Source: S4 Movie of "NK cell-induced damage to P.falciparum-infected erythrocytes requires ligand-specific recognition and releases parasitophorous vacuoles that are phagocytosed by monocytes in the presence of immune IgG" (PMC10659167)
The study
The authors mix primary human natural killer (NK) cells with human red blood cells infected with the malaria parasite Plasmodium falciparum (iRBC), in the presence of antibody against red cells, and examine how the NK cells interact with the iRBC and what becomes of the iRBC and the parasite.

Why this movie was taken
To follow single encounters live, with the vacuole that encloses the parasite (parasitophorous vacuole, PV) labelled. The parasites are strain 3D7 expressing EXP2-GFP, which marks the PV membrane green. iRBC were stained before mixing with eFluor 670 (red) and the membrane dye PKH26 (yellow; removed from the matching figure, unsure whether it is shown here). NK cells are unstained and seen only in transmitted light. Phalloidin-AF405 (blue) is in the medium; it binds F-actin and enters only cells with a permeable membrane. Anti-red-cell IgG is at 2 µg/ml. Single confocal view at 37°C, one image per minute; the printed clock runs from 0 to about 20 min. The figure sets its own time 0 at the first NK-iRBC contact, so the clocks may differ. No scale is known for the movie.

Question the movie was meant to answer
What happens to the iRBC and to the PV, and when, as NK cells and iRBC meet?

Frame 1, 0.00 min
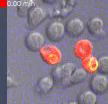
Natural killer (NK) cells are being offered antibody-coated red cells, some of them carrying *P. falciparum*. From other work, the NK receptor CD16 binds the Fc part of IgG on a target and triggers release of perforin and granzymes at the contact, and perforin opens the target membrane. An infected cell has a second barrier inside: the parasite grows within the PV, whose membrane carries EXP2, a pore protein that passes nutrients and also serves in protein export. The experiment asks whether, and in what order, these two barriers fail. Loss of eFluor 670, which labels proteins, would report a leaking host cell. Phalloidin entry would report permeability by staining the actin-containing skeleton under the red cell membrane. EXP2-GFP shows whether the PV keeps its shape.

At the start, both barriers look intact. Three red cells retain strong eFluor 670, and none shows clear phalloidin staining. Two contain a ring of EXP2-GFP, as expected for a PV membrane cut in optical section; the third shows no clear ring, so it is either uninfected or its PV lies out of focus. The unstained cells around them are mostly rounded, presumably NK cells. One already abuts the separate iRBC, which is drawn out toward it, but proximity alone does not show a functional synapse.

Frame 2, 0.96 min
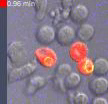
The NK cells are searching, and this first minute shows no sign of a lytic hit. The unstained cells rearrange around the red cells within one imaging interval, and several are elongated rather than round, as expected of lymphocytes crawling on actin-driven protrusions. At one image per minute their individual paths cannot be traced. The three red cells keep almost the same spacing while shifting together, so that shift is drift or flow, not pulling by NK cells.

The neighbour that abutted the separate iRBC is no longer at its tapered end, so that contact was brief or only apparent. Because the taper persists without it, my earlier suggestion that the iRBC was drawn out toward that cell is not supported. Beside the paired iRBC, an unstained cell stays close to the PV-containing side, making it a candidate for stable, antibody-mediated engagement through CD16. Both barriers still hold: eFluor 670 is retained, phalloidin shows no clear entry, and both EXP2-GFP rings persist.

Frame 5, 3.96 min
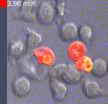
NK cells now engage the separate iRBC physically, and the red cell deforms before it shows any leak. Through 2.96 min it kept its smooth teardrop outline, even as a ruffled cell reached its tapered end. One minute later its lower side is notched and flattened where a thin, spread unstained cell, presumably an NK cell, lies against it. Such spreading fits actin-driven adhesion after CD16 binds the IgG coat, and local pushing or pulling could bend the soft red cell. An early membrane injury could also change its shape, and this frame cannot exclude that.

At the paired iRBC, the rounded neighbour has stayed beside the PV for the whole interval, strengthening the case for a stable contact, yet without visible lysis. A larger unstained cell also moved up against the opposite side, then elongated.

Both iRBC retain eFluor 670 and show no clear phalloidin entry. EXP2-GFP still outlines both PVs, so contact has not yet led to detectable permeabilization.

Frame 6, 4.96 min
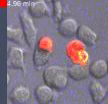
The separate iRBC has rounded up against an NK cell, which could be early injury or the squeeze of the grip itself. Within one minute its notched outline became a compact, nearly circular profile about 40% smaller in area, with a granular unstained cell, presumably the NK cell, pressed broadly against its flattened underside. A flattened red cell shows a smaller diameter as it becomes spherical, so small pores could be letting in ions and water before large proteins escape. Pulling, tilting or partial cover by the NK cell could look similar in one optical section. The cell keeps strong eFluor 670 and shows no clear phalloidin entry, so gross leakage is not evident. Its EXP2-GFP ring is no longer resolved; rupture cannot be inferred.

The paired red cells also begin to close up. Their joint outline shortens by about a quarter as the infected one slides over, or is pulled against, its partner; its EXP2-GFP ring and eFluor 670 persist. Its rounded neighbour is now separated from it, so that contact did not last, while another unstained cell abuts it from below.

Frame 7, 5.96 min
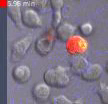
The separate iRBC fades abruptly, most likely because its NK partner has carried or tilted it out of the confocal plane rather than because it lysed. Nearly all its eFluor 670 is gone within a minute, leaving a faint smear beside an unstained cell with a hollowed, cup-like profile, presumably that partner. The hollow of the cup stays darker in transmitted light than the medium, as expected if a haemoglobin-filled cell still lies above or below the section, and the smear shows no phalloidin. A lysed cell should lose that darkness and admit the probe. One frame cannot exclude early leakage, and no EXP2-GFP ring is resolved there, so the state of this PV is unknown.

The paired red cells now form one compact, round profile, continuing their closing up, as if pressed or pulled together. eFluor 670 remains strong and the cells stay dark in transmitted light, arguing against gross leakage. EXP2-GFP appears as a compact, ring-like patch, smaller than the earlier open ring; a different section through an intact PV would give this. The unstained cells below the pair now touch or lie close to it, and one has a faint phalloidin-like edge.

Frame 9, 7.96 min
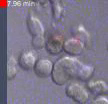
The two targets now behave differently: the separate iRBC is still intact in its NK partner's grip, while the paired cells may have begun to lose theirs. At 6.96 min the separate iRBC is again strongly eFluor 670-positive, which a cell that had spilled its protein could not achieve, and it sits in the cup of the unstained cell holding it. It dims again at 7.96 min, but its place remains dark in transmitted light, as haemoglobin out of focus would leave it.

The paired cells shrink further into one compact body at 6.96 min, with strong eFluor 670 and a small EXP2-GFP patch. A minute later only a faint eFluor 670 trace remains along the edge of an oval unstained cell, and no haemoglobin-like shadow marks the spot. That difference makes host leakage plausible, though the pair could have moved farther out of the section. Phalloidin is not clear on the trace, and the PV is not resolved.

An unstained cell touching the underside of the pair at 6.96 min is itself phalloidin-positive: probably an NK cell with a permeable membrane. It shows that the probe works here and that not every permeable cell is a target.

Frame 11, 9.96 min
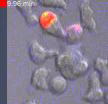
The two targets now differ clearly: at least one of the paired red cells has probably lost its outer barrier, while the separate iRBC still holds. The separate iRBC regains strong eFluor 670, first as a small patch and then as a full round profile. It stays dark in transmitted light and excludes phalloidin, so its earlier dimming was optical and its membrane is still closed to the probe 5 min after it rounded up. EXP2-GFP-like patches lie within it, perhaps with PKH26, but no clean ring is cut by the section.

The paired-cell remnant, by contrast, brightens at 9.96 min with a signal well above the medium where phalloidin reports, over residual eFluor 670, and without a haemoglobin-like shadow. Phalloidin reaching the actin of the membrane skeleton in a cell that has lost haemoglobin would give this. The remnant lies on a pale unstained cell, presumably an NK cell, so the unstained body is not itself the ghost. No EXP2-GFP is resolved there, and which partner is breached is uncertain.

The NK cell keeps its grip on the separate iRBC while changing from a cup to a tapered body whose tip reaches the remnant's neighbour; it may be crawling with its target.

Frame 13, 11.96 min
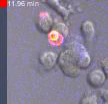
Outer membranes are now failing at both targets while one PV plainly keeps its shape. The separate iRBC, still carried as a patch on its NK partner, loses its haemoglobin-like darkness between 9.96 and 10.96 min, and by 11.96 min the patch carries phalloidin over its eFluor 670. When the same cell was merely out of focus earlier it stayed dark and excluded the probe, so focus alone does not explain this. Its outer barrier therefore probably opened about 6 to 7 min after it rounded up.

Beside the presumed NK cell that bore the paired-cell remnant, an infected cell comes into view at 10.96 min, most likely the paired iRBC. It has phalloidin along its host rim, substantial eFluor 670 and little darkness: a permeable host that keeps much labelled protein, probably because eFluor 670 is also bound to the membrane and skeleton. At 11.96 min a closed EXP2-GFP ring is resolved inside, about half the width of the host and close to the size of the paired PV at the start. So its PV has neither collapsed nor visibly swollen although the host membrane is open. The unstained cell still abuts it.

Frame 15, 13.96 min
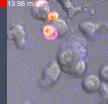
A PV has probably come out of its host intact. At 12.96 min the remnant of the separate iRBC on its NK partner turns bright with phalloidin overlapping its other labels, as a collapsed membrane skeleton would, and in the same minute a small closed EXP2-GFP ring appears right beside it with no host around it. The ring is about the width of the PVs seen at the start and its inside carries eFluor 670 but no phalloidin, which suits a PV with its parasite released as the red cell ghost folds up. In a companion movie from the study, a red cell in NK contact likewise becomes a bright ghost within about a minute as a small EXP2-GFP body appears next to it. The exit itself falls between frames, and a shrunken PKH26-stained cell is a less likely alternative.

The other infected cell takes a different course: its host rim stays phalloidin-positive, with eFluor 670 retained, while its PV ring stays closed inside. Two PVs were visible at the start and two closed rings are visible now. An unstained cell, presumably NK, touches both the freed ring and the ringed iRBC.

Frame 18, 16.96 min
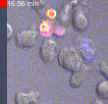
Both PVs outlast their permeable hosts. The host-free body keeps a closed, PV-sized EXP2-GFP ring through all three minutes, still excluding phalloidin, and its width does not change measurably; an edge cut through a whole red cell should not stay so constant. The other infected cell keeps its ring within a phalloidin-positive host. So loss of the outer membrane has not been followed by visible PV collapse in either within these minutes.

A second phalloidin-positive body appears where an unstained cell had touched the ringed iRBC. It is first joined by a narrow bridge, then becomes larger, rounder and nearly separate, and it holds residual eFluor 670 but no EXP2-GFP ring. This is most likely the ghost of the paired partner, which showed no PV ring at the start, coming into view as the unstained cell leaves the section; a bleb or fragment of the iRBC's own membrane is possible.

Farther off, the phalloidin-positive unstained cell stains more strongly than before, so probe is still entering or its actin is becoming more accessible: probably a dying NK cell. The remnant held by the other NK cell slips out of view after 14.96 min.

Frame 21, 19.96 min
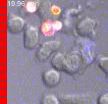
The red cells end as permeable ghosts while one PV, outside any visible host, still holds its shape. The body beside the ringed iRBC brightens in all labels and presses back against it. A dense, phalloidin-rich remnant without a ring fits a collapsed red cell membrane and skeleton, most likely the paired partner; a torn-off fragment of the iRBC should not brighten and close up. A similar bright, compact remnant enters at the side where the NK-held iRBC left, so it is probably the ghost of the separate iRBC, though its path out of view was not seen. It too lacks a ring, as expected if its PV has already left.

The host-free EXP2-GFP ring stays closed and the same width through 19.96 min, 7 min after it appeared, arguing against PV collapse there; whether its parasite is alive is not shown. The ringed iRBC's own signal draws into a compact patch, so that PV is no longer resolved: it may have turned, or changed shape, but it has not visibly dispersed. The phalloidin-positive unstained cell becomes narrow and angular, probably collapsing or squeezed, while surrounding unstained cells exclude the probe and keep changing shape.

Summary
NK cells recognise IgG on a red cell through CD16 and release pore-forming proteins; a parasite inside has a second barrier, the PV membrane. At 0 min three red cells kept eFluor 670 and excluded phalloidin, and two held EXP2-GFP rings. By 3.96 min an NK-like cell pressed against the separate iRBC, which became compact at 4.96 min, while the paired cells closed up from 4.96 to 6.96 min. The separate iRBC's eFluor 670 faded and returned while its place stayed dark, so focus explains that. The paired cells' remnant carried phalloidin by 9.96 min. The separate iRBC still excluded the probe then, lost its haemoglobin-like darkness by 10.96 min and carried phalloidin by 11.96 min. At 12.96 min its remnant became a bright ghost and a host-free EXP2-GFP ring appeared beside it. The paired iRBC kept a closed ring inside a permeable host until about 16.96 min. By 19.96 min two ringless ghosts, the ringed iRBC and the host-free PV were in view, accounting for the three red cells and two PVs at the start, if identities held between focus losses.

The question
The movie answers largely, with identities inferred. The host membrane fails first: the paired cells' between 6.96 and 9.96 min, the separate iRBC's between 9.96 and 11.96 min, about 5 to 7 min after it became compact. The PV does not collapse with it. One PV stays ring-shaped inside its permeable host for at least 5 min, until it is no longer resolved. The other probably leaves its host around 12.96 min and stays closed to 19.96 min. A companion movie shows the same sequence. The release itself fell between frames. The movie cannot exclude small PV pores or later breakdown, and it shows no parasite death. It does not identify the pore-forming protein: in other work late-stage iRBC resisted purified perforin but were lysed by granulysin (PMC8170093).

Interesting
1. The probable release of an intact PV (12.96 min). The ghost may fold up and push the PV out, or the NK cell may pull the host membrane off it; the PV membrane may be spared because pore formers never reach it or do not insert there. Confidence is moderate, since the exit was not seen and a shrunken, PKH26-stained cell could look similar. Faster z-stacks with separate EXP2-GFP and host membrane channels, and a parasite viability dye, would test this.

2. The delay between compaction (4.96 min) and phalloidin entry (by 11.96 min). Small pores could swell the cell long before the skeleton is reached, or the NK cell could grip and squeeze first and strike later. Confidence is low. A calcium or small-dye reporter, with perforin- or granulysin-deficient NK cells, would separate these.

3. Permeable hosts keep much eFluor 670. The dye binds proteins through amines (PMC6019063), so the membrane and skeleton probably hold it after haemoglobin leaves; loss of eFluor 670 is then a poor marker of lysis here. Confidence is moderate. Measuring haemoglobin absorption alongside phalloidin would test it.

4. An unstained cell near the pair is phalloidin-positive from 6.96 min and stains more strongly later, while its neighbours exclude the probe. Its permeability is fairly certain; NK identity and cause are not. CD56 labelling, with and without antibody, would show whether killing damages NK cells.

